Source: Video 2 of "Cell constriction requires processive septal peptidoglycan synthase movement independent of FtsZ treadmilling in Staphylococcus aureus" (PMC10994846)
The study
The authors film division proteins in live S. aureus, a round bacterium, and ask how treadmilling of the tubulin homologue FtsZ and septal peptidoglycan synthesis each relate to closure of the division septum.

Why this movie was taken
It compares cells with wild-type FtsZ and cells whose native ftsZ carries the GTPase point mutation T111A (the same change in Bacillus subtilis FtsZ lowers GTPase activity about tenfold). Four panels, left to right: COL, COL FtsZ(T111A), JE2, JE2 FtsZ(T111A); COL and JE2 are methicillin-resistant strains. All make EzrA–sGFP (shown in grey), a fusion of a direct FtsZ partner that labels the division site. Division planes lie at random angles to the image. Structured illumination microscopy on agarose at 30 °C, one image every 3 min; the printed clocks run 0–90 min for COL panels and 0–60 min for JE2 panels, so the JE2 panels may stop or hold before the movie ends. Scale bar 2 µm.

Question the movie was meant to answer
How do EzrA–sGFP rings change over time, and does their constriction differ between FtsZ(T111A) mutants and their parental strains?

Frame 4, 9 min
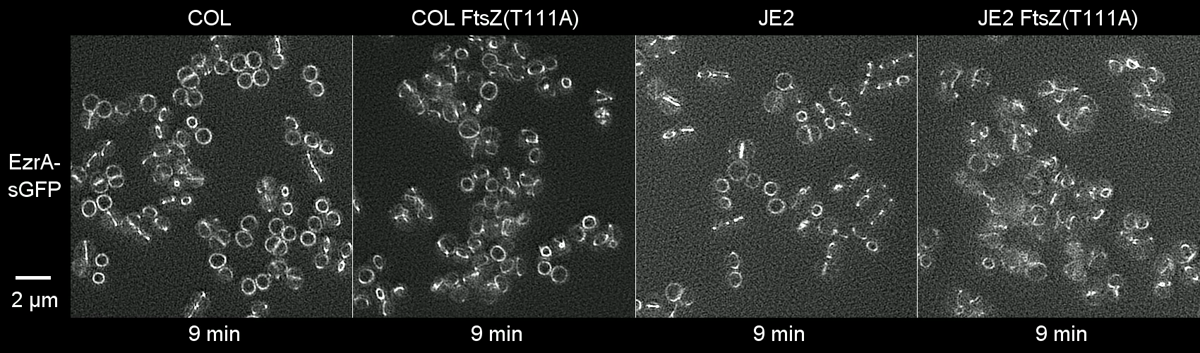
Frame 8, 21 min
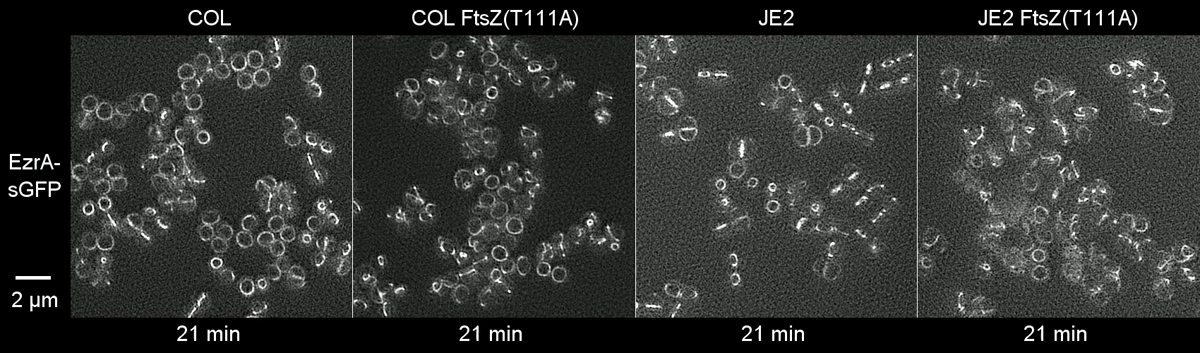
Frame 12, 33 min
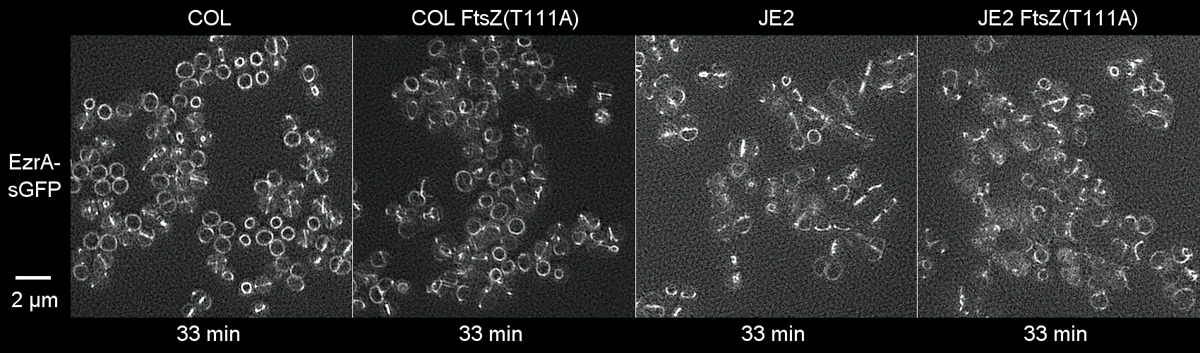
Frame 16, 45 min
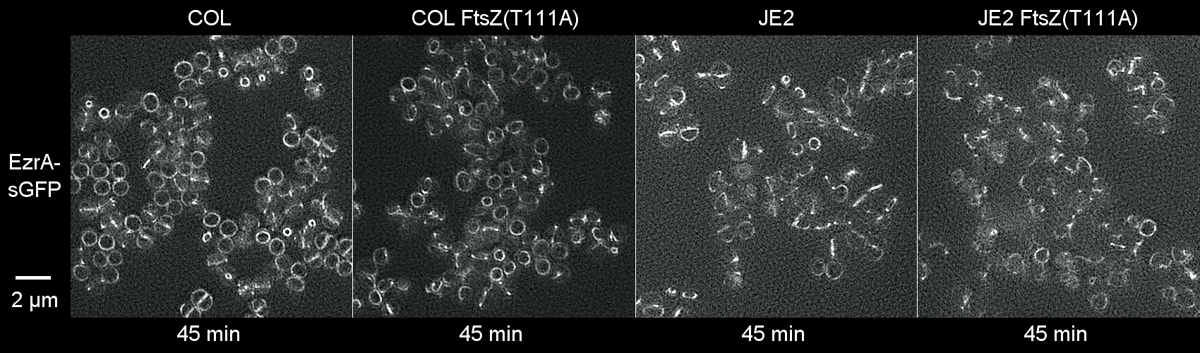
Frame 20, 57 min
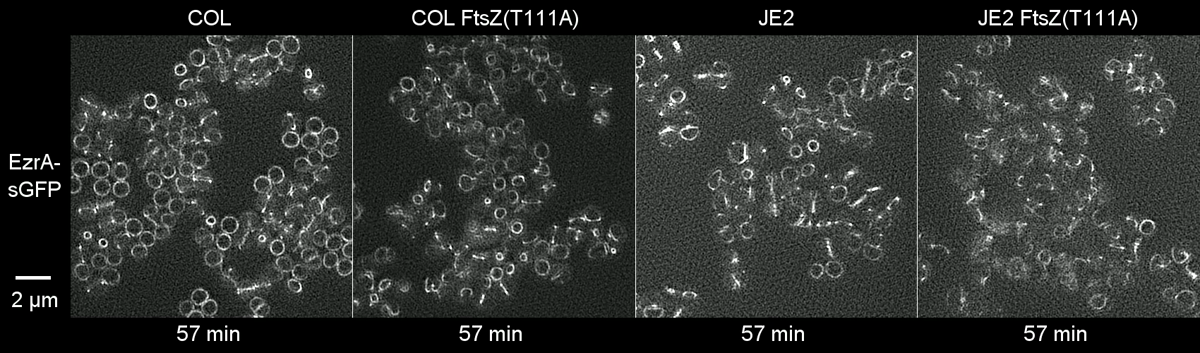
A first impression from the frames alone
Partly constricted mutant ring breaks into arcs and short lines before reaching a spot. Seen: a complete ring is visible from about 12 min and narrows slowly. At about 42-48 min it is replaced by irregular wider arcs and by 54-60 min by short line fragments, and no point stage is seen in the 3-min images. Earlier notes treat this sort of change as reorganisation or tilt. Inference: the ring may have been abandoned mid-constriction because slow FtsZ turnover cannot repair or condense it. Alternatively, daughters separated and their new sites now lie at other angles.

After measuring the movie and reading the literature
Open mutant division ring overtaken by line-shaped signals
In a bacterium whose FtsZ cannot treadmill properly, one division ring narrows, opens on one side and is gradually overtaken by line-shaped division signals without a clear closing spot, which looks more like a spiral or misplaced septum plus a new division site than like a ring falling to pieces.

The test that would decide this, a membrane or wall label showing whether the septum closed, does not exist for this cell, so the cause stays open. What follows concerns one ring and a small count in one field.

S. aureus divides by closing a ring-shaped septum; each daughter then builds its ring perpendicular to the last. A face-on ring should shrink to a spot and be followed by lines.

The ring I matched, at about 1039,212, is real. Its long axis narrows from about 0.78 to 0.55 um between 15 and 27 min, then stalls; a simple circle fit showed little change. No clear closing spot is seen. But it was not a complete ring that shattered. The south-east was always faint and the south faded by 33 min, leaving a hook; coverage never exceeded 0.79 while a neighbour was near 1.0. From 36-39 min a line appears on the left and runs beyond the ring, so it is at least partly added structure, and a smaller arc remains to about 51 min. Drift, bleaching, repeats and global focus do not explain this.

By eye, 12 of 18 JE2 detections closed to a spot or very small ring and 0 of 18 became arcs first; in JE2 T111A 4 of 18 closed and 4 of 18, including the target, became arcs without a spot. This favours abandonment and goes against my preferred account. An automatic count was weaker: lost while still 460 nm or wider, 6 of 10 in JE2 T111A, 3 of 12 in JE2, 4 of 17 in COL T111A, 6 of 32 in COL, not significant for JE2 and showing that tracking also loses wide parental rings. Replacement by lines is itself normal in parents.

The source says T111A cells have spiralling septa, citing this movie; Fig. S1b shows a bent JE2 T111A pattern with wall labelling at 30 C, and Fig. S4 misplaced septa at 37 C. I prefer a spiral or open septum, or a hidden closure, overlaid by new sites (about 60%). Abandonment is about 25%; failure of repair by slow FtsZ turnover is untested.

One point is worth keeping: constriction rates were measured only on rings that completed closure, so the similar means (14.6 and 15.1 nm/min) do not address rings that stall, and the open-septum counts I saw are for COL. A labelled fate count of JE2 T111A rings would settle it.

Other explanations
1. Ring abandoned in mid-constriction (about 25%, raised after counting). For: narrowing stops near 0.55 um, S sector lost while NE stays bright, 4 of 18 JE2 T111A vs 0 of 18 JE2 detections become arcs without a spot. Against: automatic wide losses also occur in JE2 (3 of 12) and COL (6 of 32), and the strain difference is not significant; the ring was already open; one of the four (1130,221) stays as a bright bent band to 60 min rather than dispersing.
2. Abandonment because slow FtsZ turnover cannot repair the ring (about 5%, a subset of rival 1): untested. No turnover measurement or ftsZ restoration here. Against: COL T111A wide losses 4 of 17 are close to COL 6 of 32; 2 of 12 PC190723 detections close.
3. Tilt, movement on daughter separation or local focus (about 15%). For: crowded, single plane, dim cluster. Against: the left edge stays in place and the nearby ring stays sharp.
4. Global defocus, bleaching, drift, repeated frames: rejected.

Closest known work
Nearest, opened: PMC10994846 (source; passages, figures, supplement) - spiralling and misplaced septa in the same mutant. Left as new: only the time course of one such open structure and a small, non-significant fate count. PMC7427965 (opened, passages): successive planes perpendicular, wild type; explains ring-to-line replacement. PMC12272431 (opened, passages): review; PcdA redeployed to the new site before septation is complete, supporting overlap of old and new sites. PMC8079713 (opened, passages): B. subtilis treadmilling dispensable after constriction begins but speeds it; abandonment not seen in the passages read. PMC5821461 (not opened, abstract only).

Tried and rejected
Circle fits gave a nearly flat radius (6.5 to 5.5 px), which does not itself show narrowing; the nearby line may bias them. The ellipse fit gave no output. Caliper diameters were too noisy even for closing rings. Spot score over 40: COL 19/20, COL T111A 14/20, JE2 12/14, JE2 T111A 9/14, but random positions often pass, so it is not used. Automatic last-diameter test: not significant; it also calls some JE2 rings lost that the gallery shows continuing (for example 803,136), so its false-loss rate is material. The earlier statement that 0 of 14 JE2 rings resemble the target is replaced by 0 of 18 by eye, with one ring (736,170) blurred and unscorable.

